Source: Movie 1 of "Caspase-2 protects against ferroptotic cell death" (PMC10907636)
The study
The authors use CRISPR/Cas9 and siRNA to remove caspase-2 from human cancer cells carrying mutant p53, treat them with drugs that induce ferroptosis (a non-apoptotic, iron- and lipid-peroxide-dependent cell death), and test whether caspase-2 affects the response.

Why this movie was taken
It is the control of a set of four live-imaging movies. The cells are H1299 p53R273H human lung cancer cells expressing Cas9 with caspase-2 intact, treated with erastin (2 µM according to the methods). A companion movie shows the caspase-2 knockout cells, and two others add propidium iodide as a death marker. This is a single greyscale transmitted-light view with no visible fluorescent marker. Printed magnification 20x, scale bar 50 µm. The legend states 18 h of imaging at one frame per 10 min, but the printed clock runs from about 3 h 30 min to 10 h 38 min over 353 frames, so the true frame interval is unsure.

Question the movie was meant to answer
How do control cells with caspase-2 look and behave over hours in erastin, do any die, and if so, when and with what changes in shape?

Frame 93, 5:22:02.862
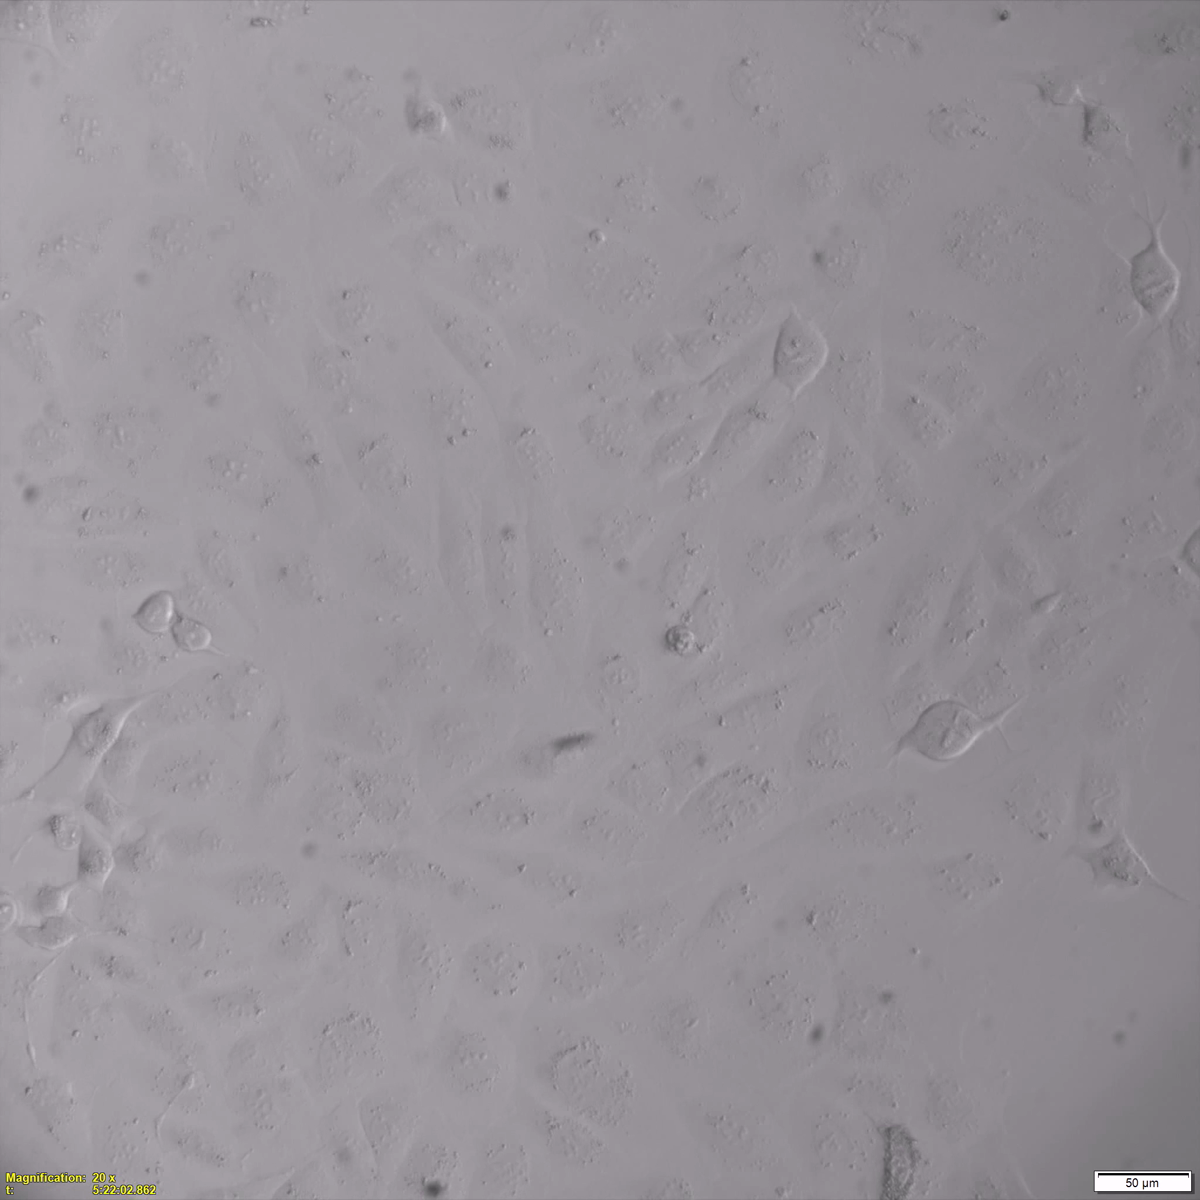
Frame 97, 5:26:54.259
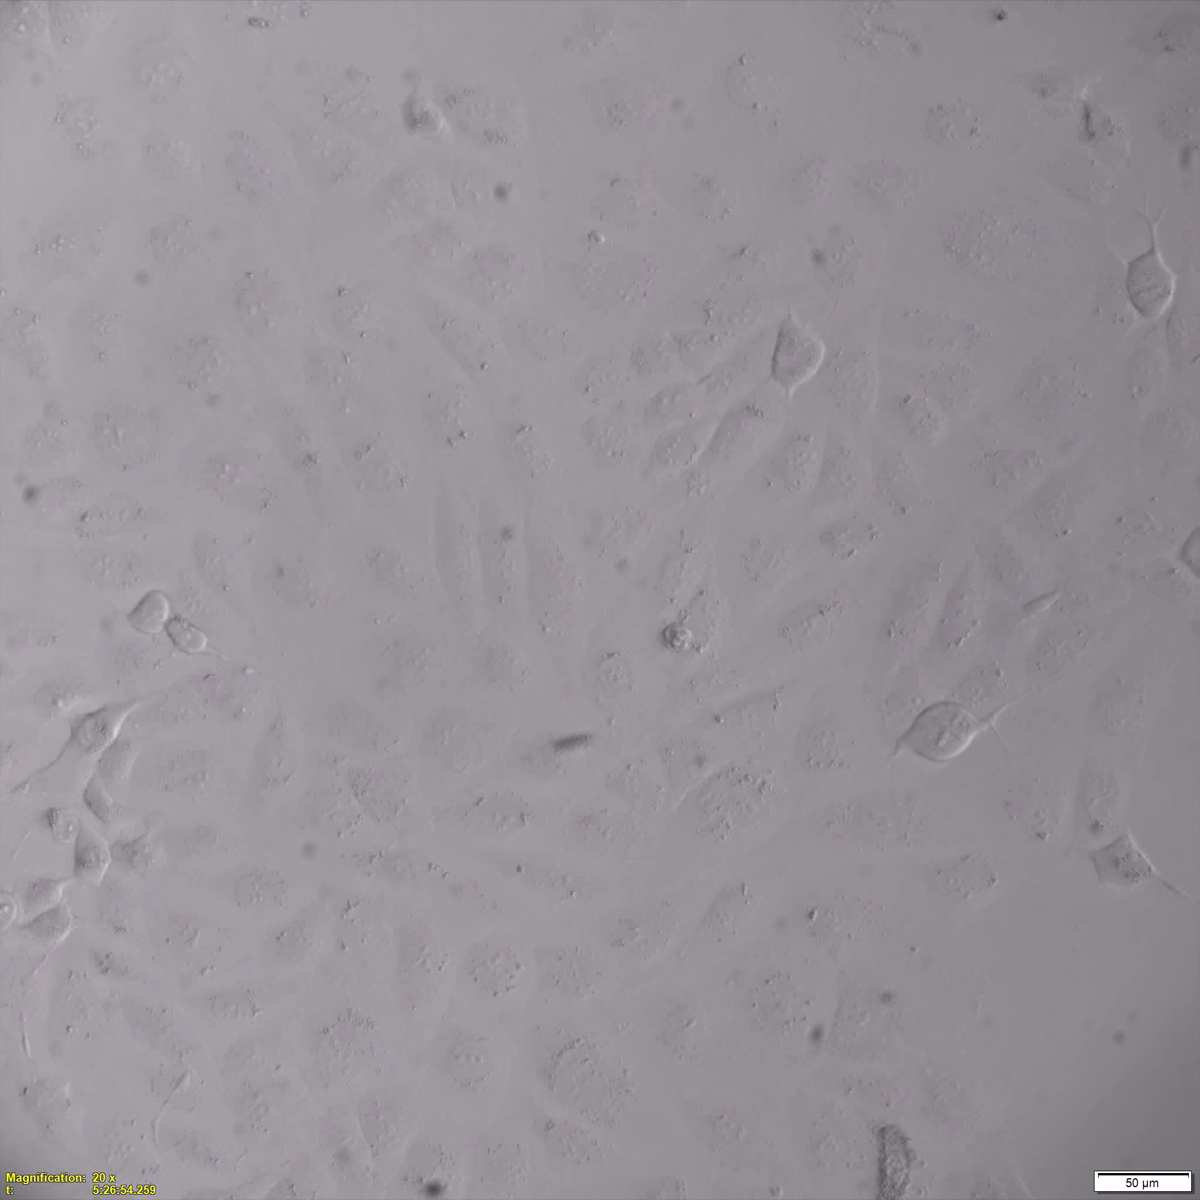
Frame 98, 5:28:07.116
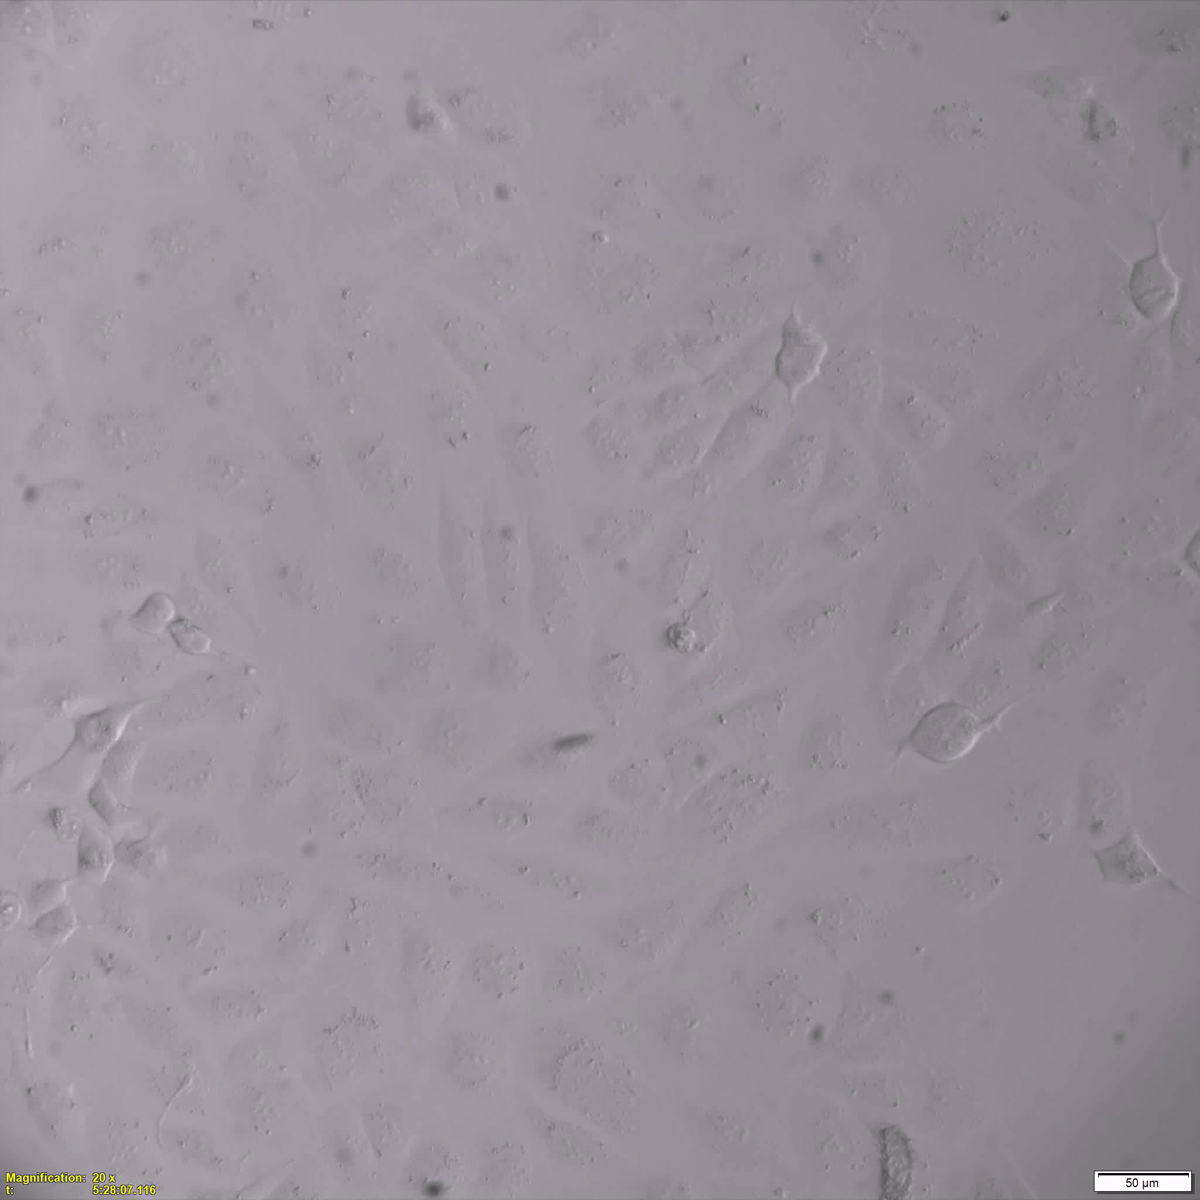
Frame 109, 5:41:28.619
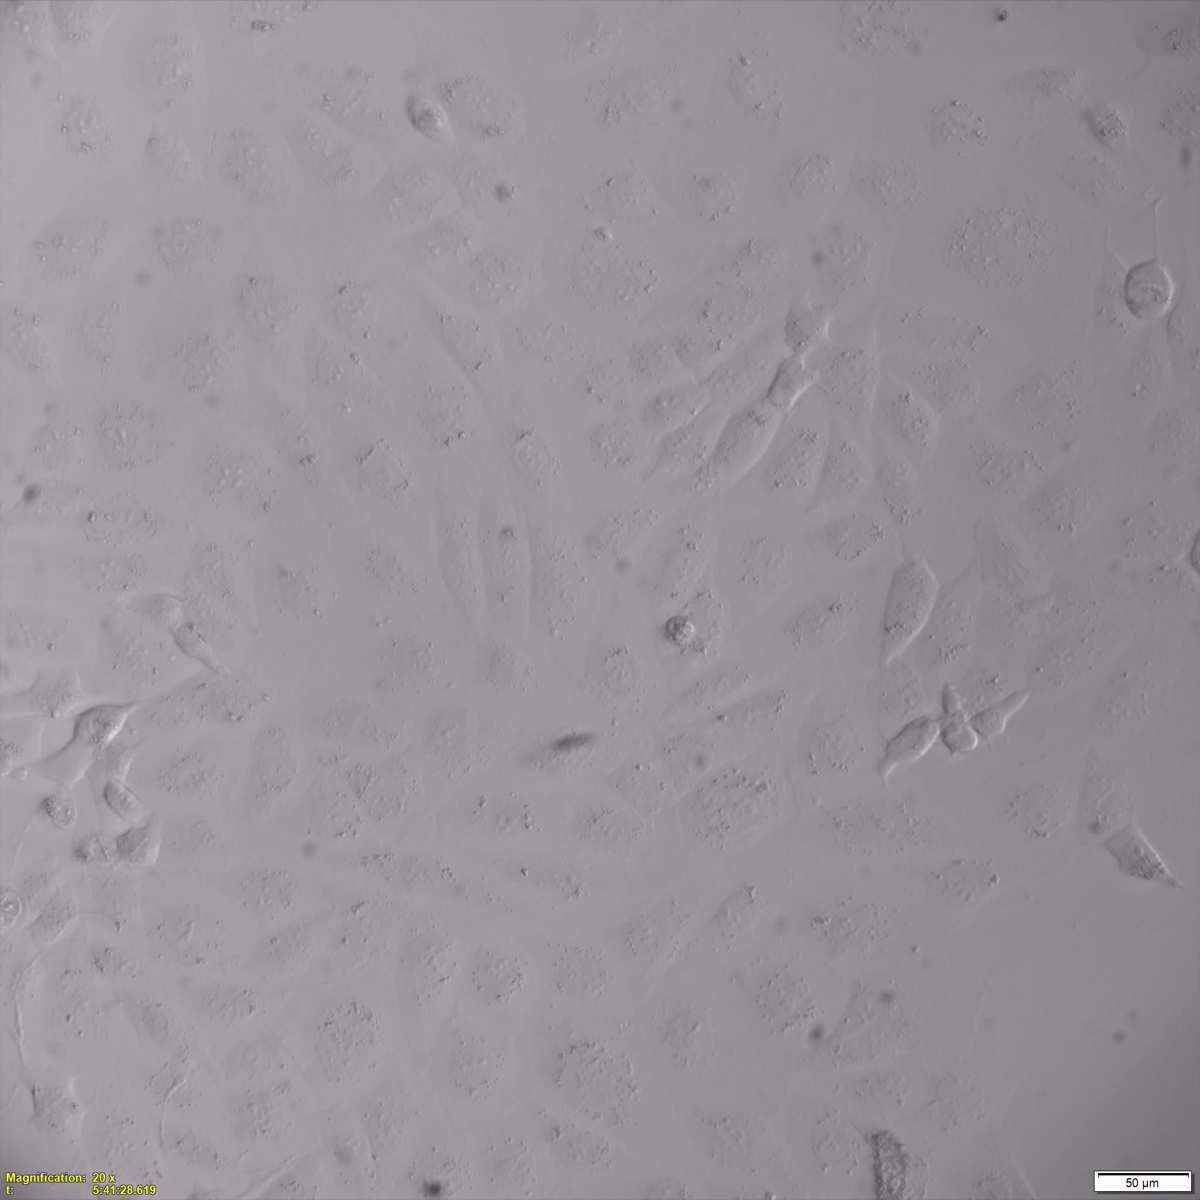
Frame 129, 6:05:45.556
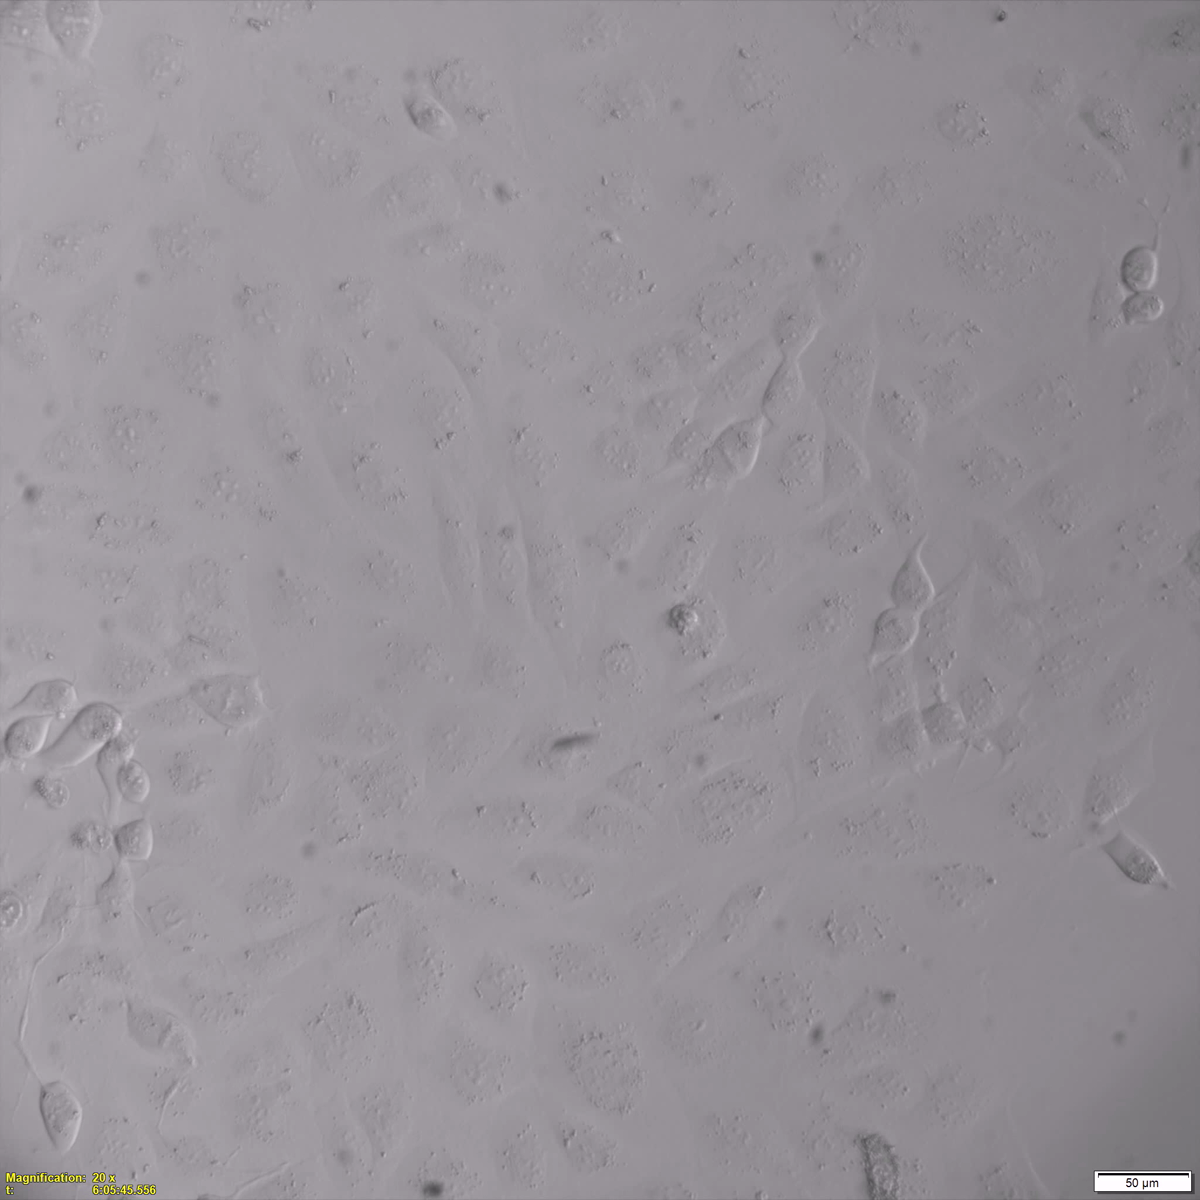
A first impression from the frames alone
The death patch spreads unevenly and stops at a sharp border with surviving cells. Seen: remnants accumulate along the left side and downward for about five hours, yet flat granular cells on the cluster's central side stay spread within one or two cell widths of corpses until the end. Inference: a freely diffusing toxic product should affect all sides, so local susceptibility, cell density, kinship or contact state may set the limit. The patch lies at the field edge, so its true centre and shape may be out of view. This containment is separate from the slow rate already noted.

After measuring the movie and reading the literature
Lopsided death patch, still moving at film end
In one film of erastin-treated lung cancer cells a patch of dying cells grew much further in some directions than others and left a few living neighbours, one of which divided, but cells were still dying at its edges when filming stopped, so a fixed border was not shown.

What cannot be tested comes first. The movie is unmarked transmitted light, shows one patch, and ends at 10:38. It cannot show that the deaths are ferroptotic, that one triggers the next, or that border cells would have lived on.

The patch is real and lopsided. Cells at the left edge shrink, round, swell and leave granular remnants from about frames 60-100. Corpse-like texture then reaches 444 px in the lower-right sector by frame 330, but in the upper and central sector gains only 30 px, from 220 to 250, between frames 220 and 330. A stricter threshold agrees; a looser one does not. Of about 10 cells followed by eye in that flank from frame 185, about 6 were flat at the end. Three form the row beside corpses, and one of these three rounded, divided at frames 217-221 and left at least one flat daughter.

The stronger claim, a sharp border where death stops, fails. About 4 of the 10 followed flank cells died after frame 185. The overall front moved from about x=120 to 380 px. At the end cells around a hole are contracted, upper left deaths have resumed, and a second cluster at right is blebbing. Cells that did die had waited up to 180 frames near a first corpse here and up to 262 in knockout Movie 2. Against this reading, the dividing lineage survived about 168 frames by eye, longer than about 90% of scored waits, so local resistance is not excluded.

Order in space is measurable: neighbours die closer in time than shuffled in Movie 1 (43 objects, p=0.004), Movie 2 (90 objects, 0 of 1000 shuffles) and Movie 4 (207 PI objects). A sensitivity gradient would give this too. A lasting border appears in 0 of 3 other movies: Movie 2 loses nearly all cells, Movie 4 fills with PI, and Movie 3, the same genotype, has no patch.

Fig 2c shows the patch without comment, and the passages read do not mention spread. The nearest paper opened, on ferroptotic trigger waves, already reports spread in erastin, halting at wide gaps and proposed redox boundaries; another limits spread by contact. The first reader's argument that a diffusible product must hit all sides is weak, since receiving cells must also be sensitive (inference). What remains is a slow, ragged, unfinished front in a single control field. Longer, wider imaging with a lipid-peroxide probe and ferrostatin-1 would separate delay from arrest.

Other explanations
1. True local containment by less sensitive or related cells (about 15%). For: two thresholds show a plateau; one long-lived dividing lineage. Against: 1 of 3 border cells only; about 4 deaths in that flank. Untested: redox state, lineage. 
2. Loss of contact (about 10%). For: a hole about 150 px (80 um) wide opens by frame 255. Against: the quiet upper flank has no hole and living cells lie close to corpses. Untested: junctions. 
3. No spreading signal, only a fixed patchwork or gradient of sensitivity (about 12%). For: the patch enters from the field edge, a second patch arises at right, Movie 3 has none. The neighbour synchrony in Movies 1, 2 and 4 fits this as well as a signal, so it does not decide. Against: outward sequence over hours. 
4. Imaging artefact alone (below 3%): frame checks clean.

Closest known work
Nearest: PMC11639682 (opened, passages; Nature 2024): erastin-treated RPE cells die in spatially coupled waves at about 5.5 um/min; waves cross gaps of 35-118 um, halt in half of 120-200 um gaps and always above 200 um; redox-monostable regions are proposed as boundaries and limb waves leave lateral cells alive. Same: spread with limits and survivors. Differs: other cells, measured ROS, gaps made on purpose; here a front of about 0.5 um/min with no shown arrest. 
PMC11947162 (opened, passages): spread depends on distance and alpha-catenin contacts; confluence changes sensitivity; HT-29 spread is limited. Uses optogenetic GPX4 loss. 
PMC13440254 (opened, first part; review): local versus long-range spread, recipient sensitisation. 
PMC13503882 (opened, passages; review): what ends spread is largely unknown, and sensitivity gradients can mimic it. 
Left as new: only that an H1299 p53R273H control field shows a slow, lopsided patch with a neighbour completing division.

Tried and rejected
A kymograph over x hid the sector difference, so angular sectors were used. The plateau is lost at threshold 5. I first read the shrunken body at (215,755) as a corpse; dense frames show a daughter that flattens. My first statement that all border survivors fall inside the usual waiting time was too strong: the by-eye exposure of the dividing lineage (about 168 frames) is in the upper 10%. The texture objects merge or miss corpses and include some mitotic cells, and waiting times exclude cells that never died, so they are approximate and biased short. Movie 3 PI was checked for a patch: at most 0.19% of area in sampled frames, while the same test finds 15.2% in Movie 4. The 10 min legend was rejected for Movie 1: the clock gives about 73 s per frame, and one division's rounding (about 87 frames) would last 14.5 h instead of about 106 min. One patch cannot give a statistical test of arrest.

